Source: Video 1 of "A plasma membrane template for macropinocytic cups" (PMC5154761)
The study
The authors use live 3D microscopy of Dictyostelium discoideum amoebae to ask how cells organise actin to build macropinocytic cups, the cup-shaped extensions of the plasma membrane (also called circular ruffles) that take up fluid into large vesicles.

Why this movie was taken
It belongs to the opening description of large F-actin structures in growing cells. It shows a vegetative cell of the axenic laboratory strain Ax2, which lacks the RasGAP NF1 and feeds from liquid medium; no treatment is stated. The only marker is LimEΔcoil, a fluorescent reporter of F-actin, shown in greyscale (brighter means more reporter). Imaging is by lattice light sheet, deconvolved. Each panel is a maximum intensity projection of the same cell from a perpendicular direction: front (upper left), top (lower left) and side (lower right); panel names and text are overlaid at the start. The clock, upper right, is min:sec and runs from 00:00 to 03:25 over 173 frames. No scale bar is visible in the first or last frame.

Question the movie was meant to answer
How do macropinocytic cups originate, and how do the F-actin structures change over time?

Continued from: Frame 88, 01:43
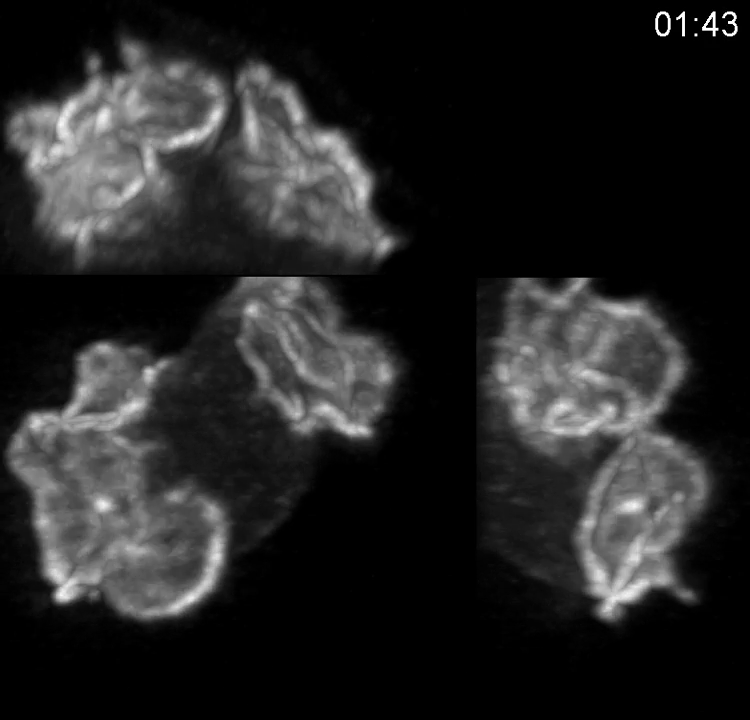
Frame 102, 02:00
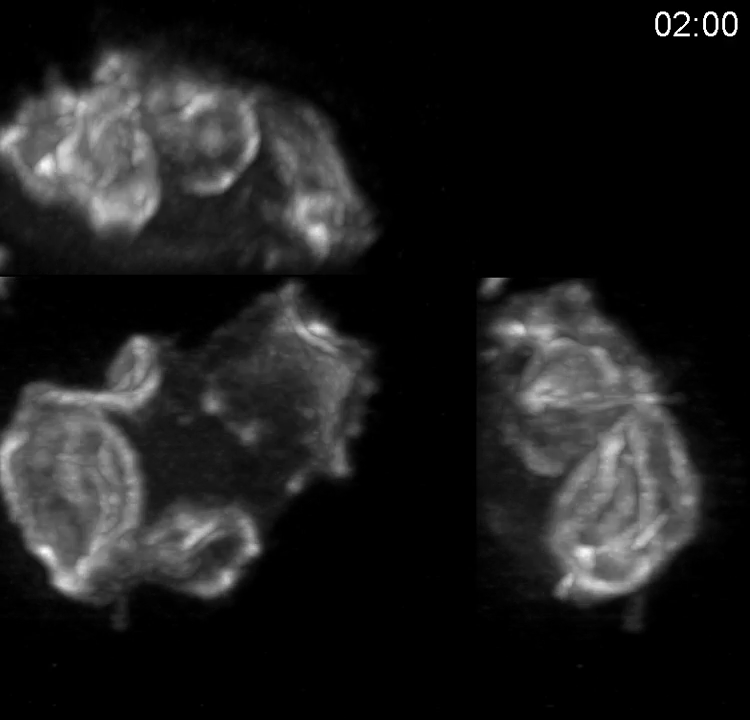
The cell is dividing its far-flank cup while the opposite one loses its F-actin. On the far flank, the rounded lobe shrinks and pulls away until only a dim, narrow waist joins it to the larger cup by 01:57, so the subdivision I suspected earlier now looks real. Its F-actin collects into a smaller, ring-like structure with internal folds. The larger cup rounds up to a pointed oval with a nearly continuous, actin-rich rim and lengthwise folds inside. This could bring its lips closer together, but no sealed vesicle is visible. The thin-walled neighbouring lobe contracts to a small loop.

At the opposite end, the trough disappears by 01:49 into a broad, evenly speckled patch. The patch holds its outline until about 01:56 and then fades in place, its inner edge breaking into puncta, while bright ridges persist at the outer margin with a basal knot. From the side its lower edge is smoothly rounded, and in the front view an inner wall runs parallel to the cell surface. It may therefore be a large, flattened compartment whose lips met along the outer ridges and which is now shedding its coat; in other work, new macropinosomes keep F-actin for some seconds before losing it (PMC7616836). A cup flattening into the cortex as filaments disassemble would look similar, and lip fusion is not resolved.

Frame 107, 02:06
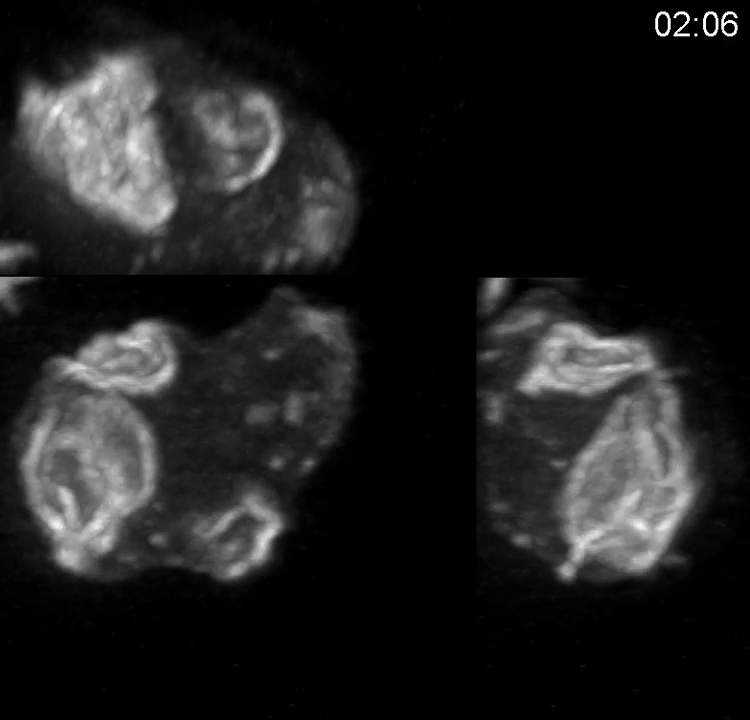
The cell is tightening its large far-flank cup while the opposite cup finishes losing its F-actin. From above, the large cup narrows and its outer wall draws inward, leaving a dim cell margin beyond the bright F-actin lining by 02:06. A short fold appears at its pointed end at about 02:03 and lengthens inward, while in the front view its walls merge into one dense mass. This would suit lips drawing together over a cavity, but infolding of a collapsing cup remains possible and no sealed vesicle is resolved.

The neighbouring small loop reverses its contraction, widening into a folded, actin-rich oval, probably through new branched assembly. The split-off cup loses F-actin on its inner side, changing from a ring to an open crescent, and its waist fades into ordinary cortex.

At the opposite end, the ridges and basal knot dim and the margin smooths. F-actin over the former patch, about four times the cytoplasmic level at 01:50, is down to about one and a half times by 02:06, without first gathering into a knot as the first large cup did. This fits coat loss after closure at least as well as regression, though F-actin alone cannot decide. Scattered puncta brighten where the patch had been from about 02:03, perhaps endocytic patches or remnants of its coat.

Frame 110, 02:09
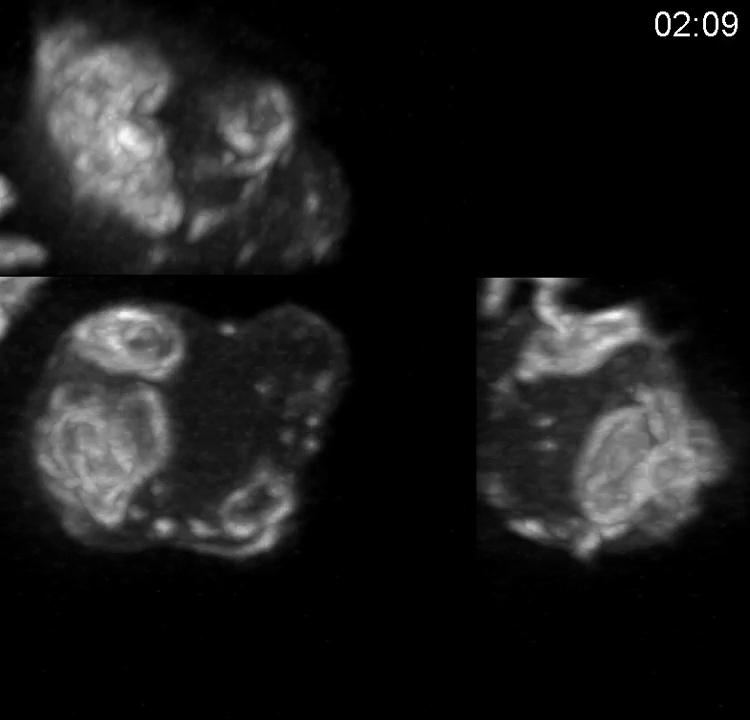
The cell may be sealing two of its cups, with F-actin now lining compartments set inside the outer margin. The split-off cup's open crescent closes into a small ring between 02:08 and 02:09, while a separate F-actin arc forms along the membrane outside it and runs down toward the substrate. This corrects my impression that the cup was simply losing its inner wall. It favours internalisation with new cortical assembly behind it, though a second ruffle rising beside an open cup could look the same.

In the large cup, the side view now separates a smooth, F-actin-lined oval from a fan of folds pushing up above it. Lips extending and folding over a deeper cavity would explain this, but lip fusion is not resolved and infolding remains possible.

The neighbouring loop smooths into an oval around a small, dark-centred ring and separates clearly from the large cup. Puncta brighten along the margin between the cups from 02:08, perhaps as endocytic patches or early ruffle assembly.

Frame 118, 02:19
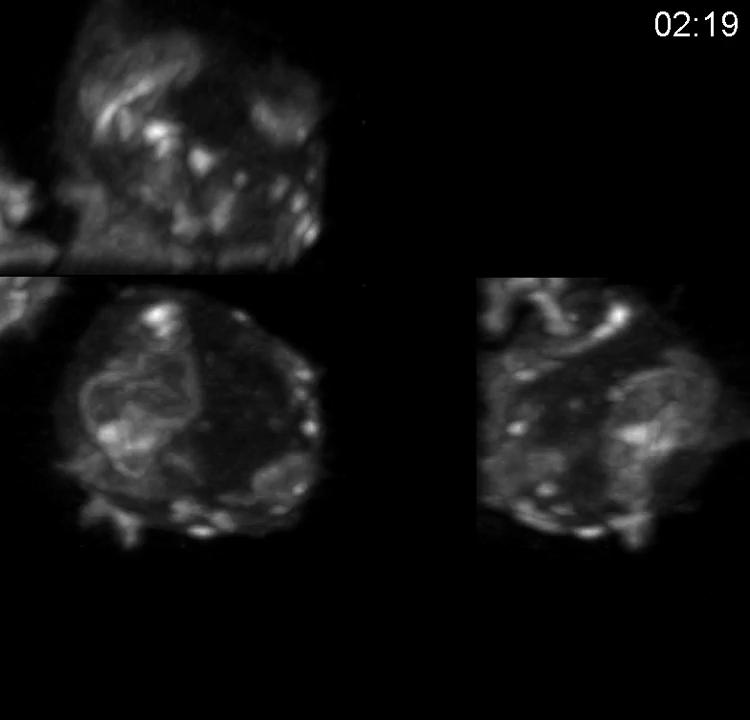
The cell has probably internalised its large far-flank cup and is stripping the F-actin from it. The dense folds clear quickly between 02:10 and 02:14, leaving a thin, smooth lining around an angular compartment well inside the cell margin, while the fan of folds outside it draws into a point and fades by 02:19. The first cup crumpled into a knot; this one stays wide as its actin thins, which favours closure. A bright patch persists on one side of the wall, perhaps a sealing site or remaining folds, and lip fusion is still unresolved.

The split-off cup is probably internalised too. Its ring stays closed and inside the separate cortical arc until about 02:13, then dims to a rounded patch of much the same size, while the arc outside it breaks into puncta. The neighbouring oval is less certain: it shrinks to a bright knot, suggesting collapse or constriction around a small vesicle.

Freed actin may be reused: puncta multiply along the rounding trailing margin from 02:14, and a diffuse basal sheet spreads from about 02:18, with a spiky protrusion by 02:19.

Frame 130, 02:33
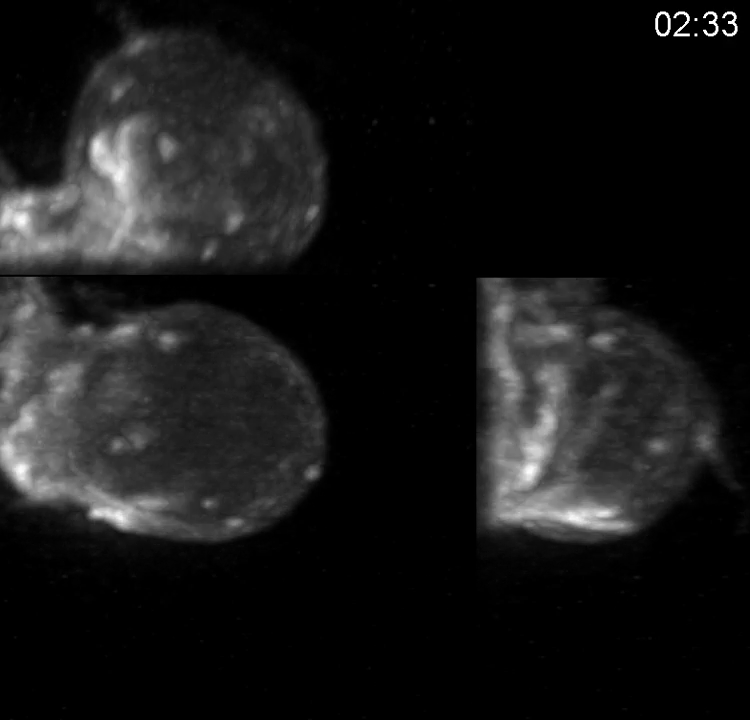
The cell is switching from cup building to spreading. A diffuse F-actin sheet widens along the substrate from about 02:21, pushes past the far-flank margin and reaches the field edge by 02:33, while the body behind it rounds into a smooth dome. Branched actin assembly probably drives this lamella-like advance. The body also looks hazier, but the display contrast rises as the bright cups disappear, so release of reporter into the cytosol cannot be inferred.

The large compartment's lining becomes indistinct from above by about 02:24, though the front view still shows a fading arc until about 02:31; only small puncta remain near it. The rounded split-off compartment also fades in place by about 02:28. Both fit coat loss after closure, but F-actin alone cannot confirm that vesicles survive. The neighbouring knot disperses by 02:26, and the trailing puncta largely fade.

One spike lengthens into a filopodium until about 02:26, then disappears by 02:33. Beside it, an upright F-actin wall strengthens along the side margin, rooted in the spreading sheet, and looks forked by 02:33; with the parallel ridges nearby, it may be a new ruffle, but no cup is enclosed.

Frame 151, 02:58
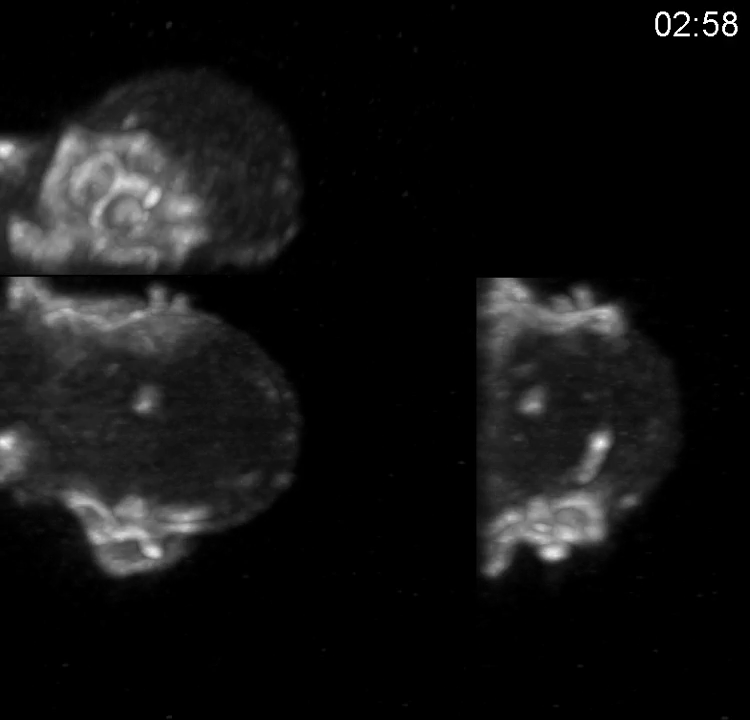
The cell is turning F-actin at the side edge of its spreading sheet into a new ruffle system. The tall, forked wall on that margin loses definition and is gone by 02:42, but F-actin stays dense at its foot on the substrate, so the new structure grows from actin already there and not from bare cortex. Within this basal patch a small ring with a dim centre is visible by about 02:43. The patch sharpens into a rounded disc after 02:46 and by 02:58 projects outward as folded walls. Face-on, two ring-like ridges lie inside a brighter angular border; from above, one fold encloses a dim hollow. Branched assembly is probably becoming focused at nascent rims, but whether this is one folded cup or several is unclear. In other work, basal waves can form macropinosomes when they escape up the side of the cell (PMC7614961), which this sequence resembles.

The opposite margin thickens more gradually and has knobby projections by 02:58, perhaps another ruffle starting. Meanwhile the spreading sheet fades from about 02:46 and the dome lowers. Surface puncta peak around 02:46–02:50, then mostly vanish as the ruffle grows, so the cell may be redeploying actin, though their short lifetimes alone could explain this.

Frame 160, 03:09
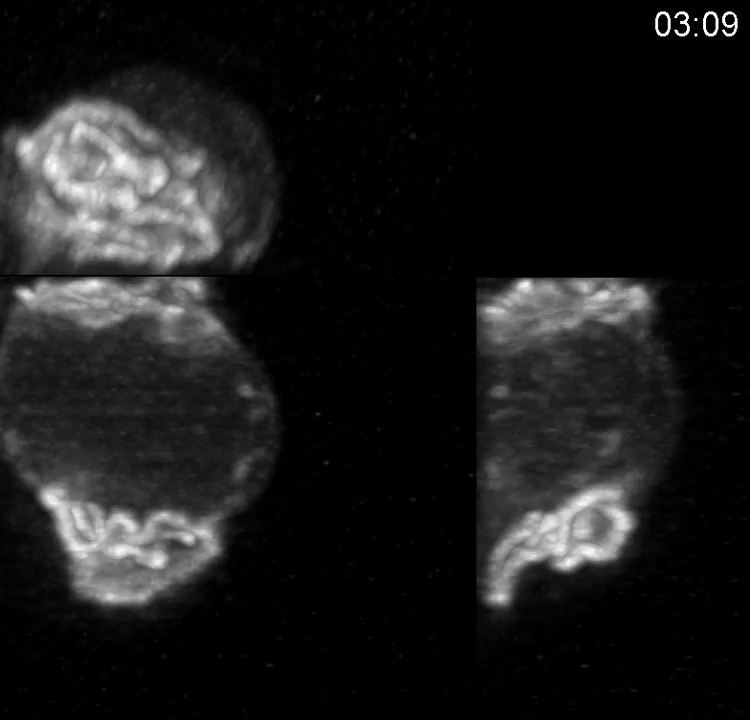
The cell is enlarging its new side-margin ruffle into a broad, folded cup system, and one cup now dominates within it. Of the two ring-like ridges, the one nearer the substrate opens into a hook by about 03:02 and breaks up into folds, while the upper one widens into an oval hollow with an actin-rich lip. That hollow also appears as a ring from the side by 03:08, so it is a real pocket and not just overlapping folds, though sealing is unresolved. Below it, a sheet extends along the substrate, and the walls at the ruffle's base buckle into loops. Branched assembly is probably adding wall faster than the ruffle can spread.

The opposite margin thickens into a dense, folded F-actin band that absorbs its knobs by 03:09, supporting a second ruffle there.

At the far flank, a small F-actin ring peaks near 03:02 and fades by 03:08, perhaps an abortive cup or a small vesicle losing its coat. That margin rounds inward as the earlier spreading reverses.

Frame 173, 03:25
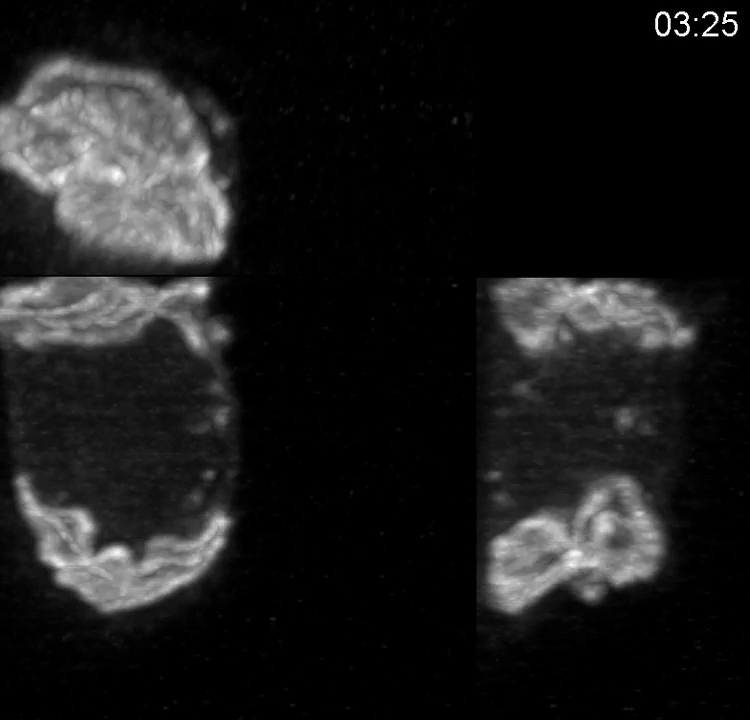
The cell is expanding the side-margin ruffle into two neighbouring cups as its body narrows between two actin-rich ends. From the side, the upper hollow grows from a small ring into a tall oval with a fold inside. The sheet along the substrate opens into a second hollow from about 03:18, leaving two lobes joined at a bright F-actin waist by 03:25. Branched assembly is probably widening both rims, and the waist may be a shared wall. From above, the looped folds at the base flatten and spread along the margin, as if buckled wall is being pulled out into cup lining. Neither cup has visibly sealed.

The opposite ruffle also thickens and extends round the corner, with a separate arm by 03:25; the two ruffles overlap in the front view, so its dense texture is not one cup. The far flank keeps retracting, while puncta return there from about 03:18 as both ruffles grow, weakening my actin-redeployment idea. The movie ends with cups still arising from fresh marginal assembly and subdividing.

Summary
This Ax2 amoeba repeatedly built, remodelled and dismantled F-actin-lined cups at its margin, several at a time. In other work, active Ras and PIP3 patches organise such cups and SCAR/WAVE with Arp2/3 extends their rims; only F-actin is visible here. The ruffles present at 00:00 had different fates: one flank sheet regressed by 00:20, the far-flank cups split and at least one compartment was probably internalised around 00:32–00:44, and the large cup shrank to a knot and dispersed by 01:02. An F-actin sheet spread along the substrate from 00:32. New ruffles rose at two margins from about 00:50, one from the sheet's edge, and became broad cups by 01:21. The opposite one faded in place between 01:49 and 02:06, through closure and coat loss or through flattening. The far-flank one split around 01:43–02:00, and both parts probably closed near 02:09–02:13, losing their linings over roughly the next 15 seconds. The cell then spread along the substrate again. F-actin at the side of this second sheet formed a small ring by 02:43 and grew into a folded ruffle with two neighbouring cups by 03:25, as another ruffle thickened at the opposite margin.

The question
The movie answers partly. Cups have two visible origins. Some grow from F-actin at the substrate: the far-flank knot at 00:50–01:21, and the basal patch that holds a small ring by 02:43, becomes a disc with ring-like ridges and expands into hollow cups. Others form by splitting of an existing cup (00:22–00:28, 01:43–02:00). Once formed, they widen, fold, split, collapse to a knot (00:44–01:02) or probably close (02:09–02:19). Closure remains inferred, because lip fusion and trapped fluid are not seen, and fading in place (01:49–02:06) is ambiguous. F-actin alone cannot show what starts a patch or places its rim, and one partly clipped cell cannot show how common each route is.

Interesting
1. The basal patch held a small ring by 02:43 and ring-like ridges by 02:58, and F-actin lined cup walls as well as lips. In other work a PIP3 domain defines the cup, SCAR/WAVE rings it, and an F-actin scaffold runs from lip to base (PMC7614961). The same patch may set the ring here, but no signal was imaged. Test: image PIP3 and SCAR/WAVE reporters alongside LimEΔcoil, then inhibit PI3-kinase.

2. The large compartment's dense F-actin thinned rapidly after 02:10, while a bright patch persisted on one wall. Closure might trigger coat removal everywhere except the sealing site, or a tether to the surface may remain, as macropinosomes often keep one for 10 seconds or more (PMC7614961). Confidence is moderate to low. Test: use fluid dextran and a membrane marker to time sealing and release.

3. Twice a substrate sheet preceded a new ruffle rising from its edge (00:32–01:03 and 02:18–02:58), and the first sheet arose beside a closing cup, joined to its wall in projection. Ventral waves and cups may be interchangeable states of one patch; basal waves are reported to yield macropinosomes only if they escape up the cell's side (PMC7614961). Confidence is low, with two episodes. Test: follow PIP3 and F-actin together in many whole cells, asking whether one continuous PIP3 domain passes between cup, sheet and new ruffle.

